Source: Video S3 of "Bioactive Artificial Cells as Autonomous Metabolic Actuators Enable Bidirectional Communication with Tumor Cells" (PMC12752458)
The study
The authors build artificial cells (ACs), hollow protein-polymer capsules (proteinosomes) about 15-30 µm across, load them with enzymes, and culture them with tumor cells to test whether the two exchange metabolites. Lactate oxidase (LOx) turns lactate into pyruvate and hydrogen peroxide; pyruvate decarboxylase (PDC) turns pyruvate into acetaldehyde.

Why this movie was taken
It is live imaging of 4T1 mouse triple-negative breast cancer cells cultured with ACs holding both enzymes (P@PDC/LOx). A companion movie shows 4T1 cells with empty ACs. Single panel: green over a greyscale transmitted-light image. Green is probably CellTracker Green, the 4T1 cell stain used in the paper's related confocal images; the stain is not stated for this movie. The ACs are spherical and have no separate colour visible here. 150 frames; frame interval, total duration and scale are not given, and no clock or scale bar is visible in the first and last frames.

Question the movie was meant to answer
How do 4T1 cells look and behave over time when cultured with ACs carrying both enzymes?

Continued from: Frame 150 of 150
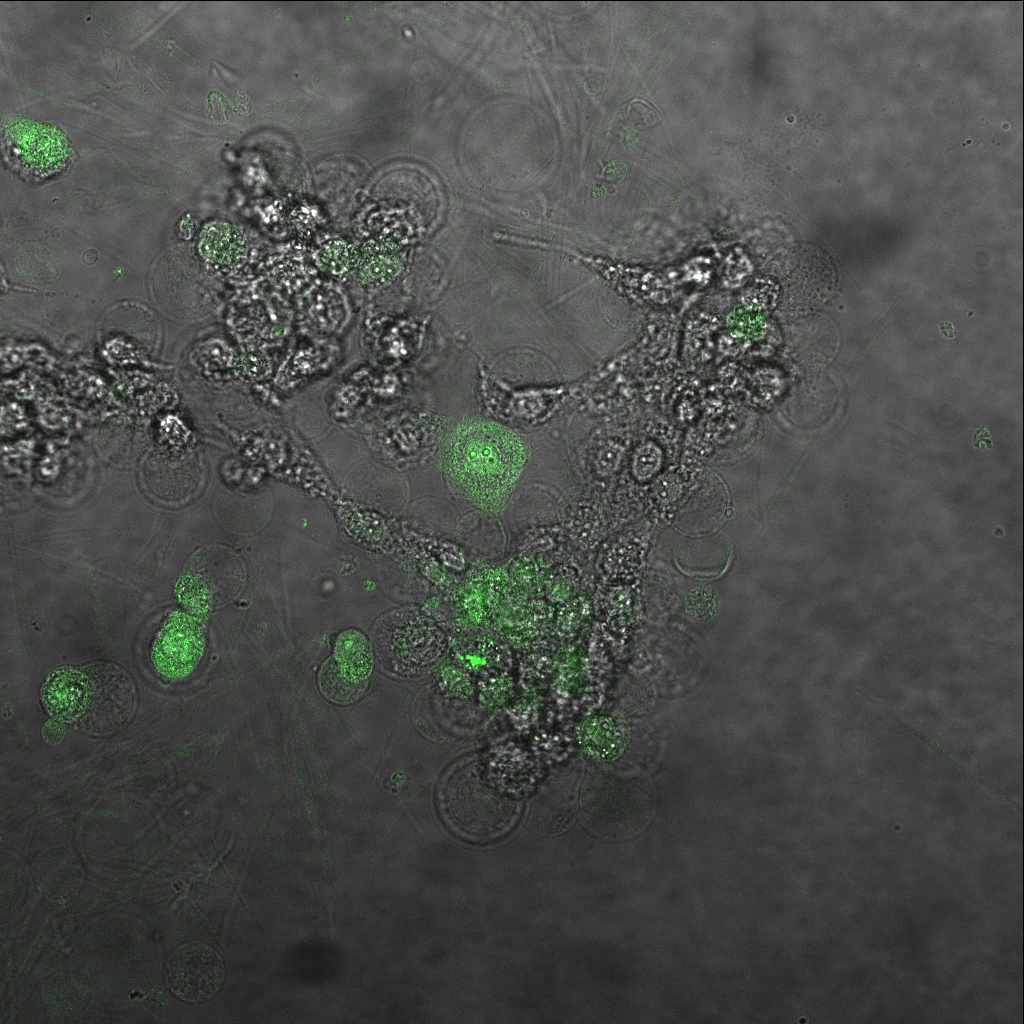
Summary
4T1 cells typically export lactate. In the capsules, LOx should turn this into pyruvate and hydrogen peroxide, and PDC should turn the pyruvate into acetaldehyde, so the cells' own waste could come back to them as a stress. None of these metabolites is visible here. Times are frame numbers, because the interval is unknown.

At frame 1 the colony is mostly flat, cohesive and stained, with a few rounded or granular cells. By frame 9 it is retracting extensions and closing a gap, so it is still motile. Around frames 10-25 margin cells lose anchorage, recoil and bleb, and blebbing spreads to cells without a visible tether. From about frame 26 to 61 blebs swell and pale, and flat interior cells abruptly lose stain, many of them into a balloon, consistent with membrane failure. The upper lobe lasts longest, contracting and then failing cell by cell to about frame 135. By frame 150 granular bodies, pale shells and a few stained cells remain, almost motionless.

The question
The movie answers the descriptive question clearly. Beside capsules carrying both enzymes, 4T1 cells go from a spread colony (frame 1) through retraction and blebbing (frame 25) to widespread stain loss and granular remains (frames 42, 99 and 150). Clearly stained area falls from about 25% of the field to 2%. No cell visibly recovers.

The companion movie with empty capsules looks very different: cells stay flat, stained area rises from about 48% to 74% of the field by frame 73, and the layer then dims gradually while staying spread. That makes the capsule's contents the likely cause, but one field each, with illumination and frame interval not stated, cannot prove it. Nor can it separate peroxide from acetaldehyde. The paper's text reports that empty capsules were nontoxic and that LOx alone was more toxic than PDC with LOx, which favours peroxide as the main injury. How many cells die stays uncertain: there is no death marker, focus shifts change the stain (frame 80), and retained stain does not prove survival. Swelling and leakage suggest necrosis or late apoptosis but cannot separate them.

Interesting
First, ballooning at the moment of stain loss is not confined to rounded cells: flat or elongated ones do it too (frames 34, 38 and 50), although the polygonal and bridge cells show no balloon. Swelling may be a common last step. In fibroblasts, necrosis caused by hydrogen peroxide involves swelling, and swelling can activate the membrane-permeabilizing protein NINJ1 [PMC10657445]. I am fairly sure of the pattern, less of the cause. Imaging propidium iodide with and without osmoprotectant, and in cells lacking NINJ1, would test it.

Second, touching cells fail far apart in time, and the upper lobe outlasts the interior. Antioxidant capacity, aldehyde clearance or local exposure could differ. The stagger is clear, its cause a guess. A peroxide sensor in each cell, plus added catalase, would separate dose from tolerance.

Third, the polygonal cell brightens as it draws in, loses about 40% of its stain in one step at frame 35, yet keeps a remainder, with marked nucleoli, to frame 150, while many emptied neighbours do not. Its proteins may have bound more dye or become crosslinked, perhaps by aldehyde. I am fairly sure of the retention but not the mechanism. Propidium iodide and detergent extraction, with and without added acetaldehyde, would test it.

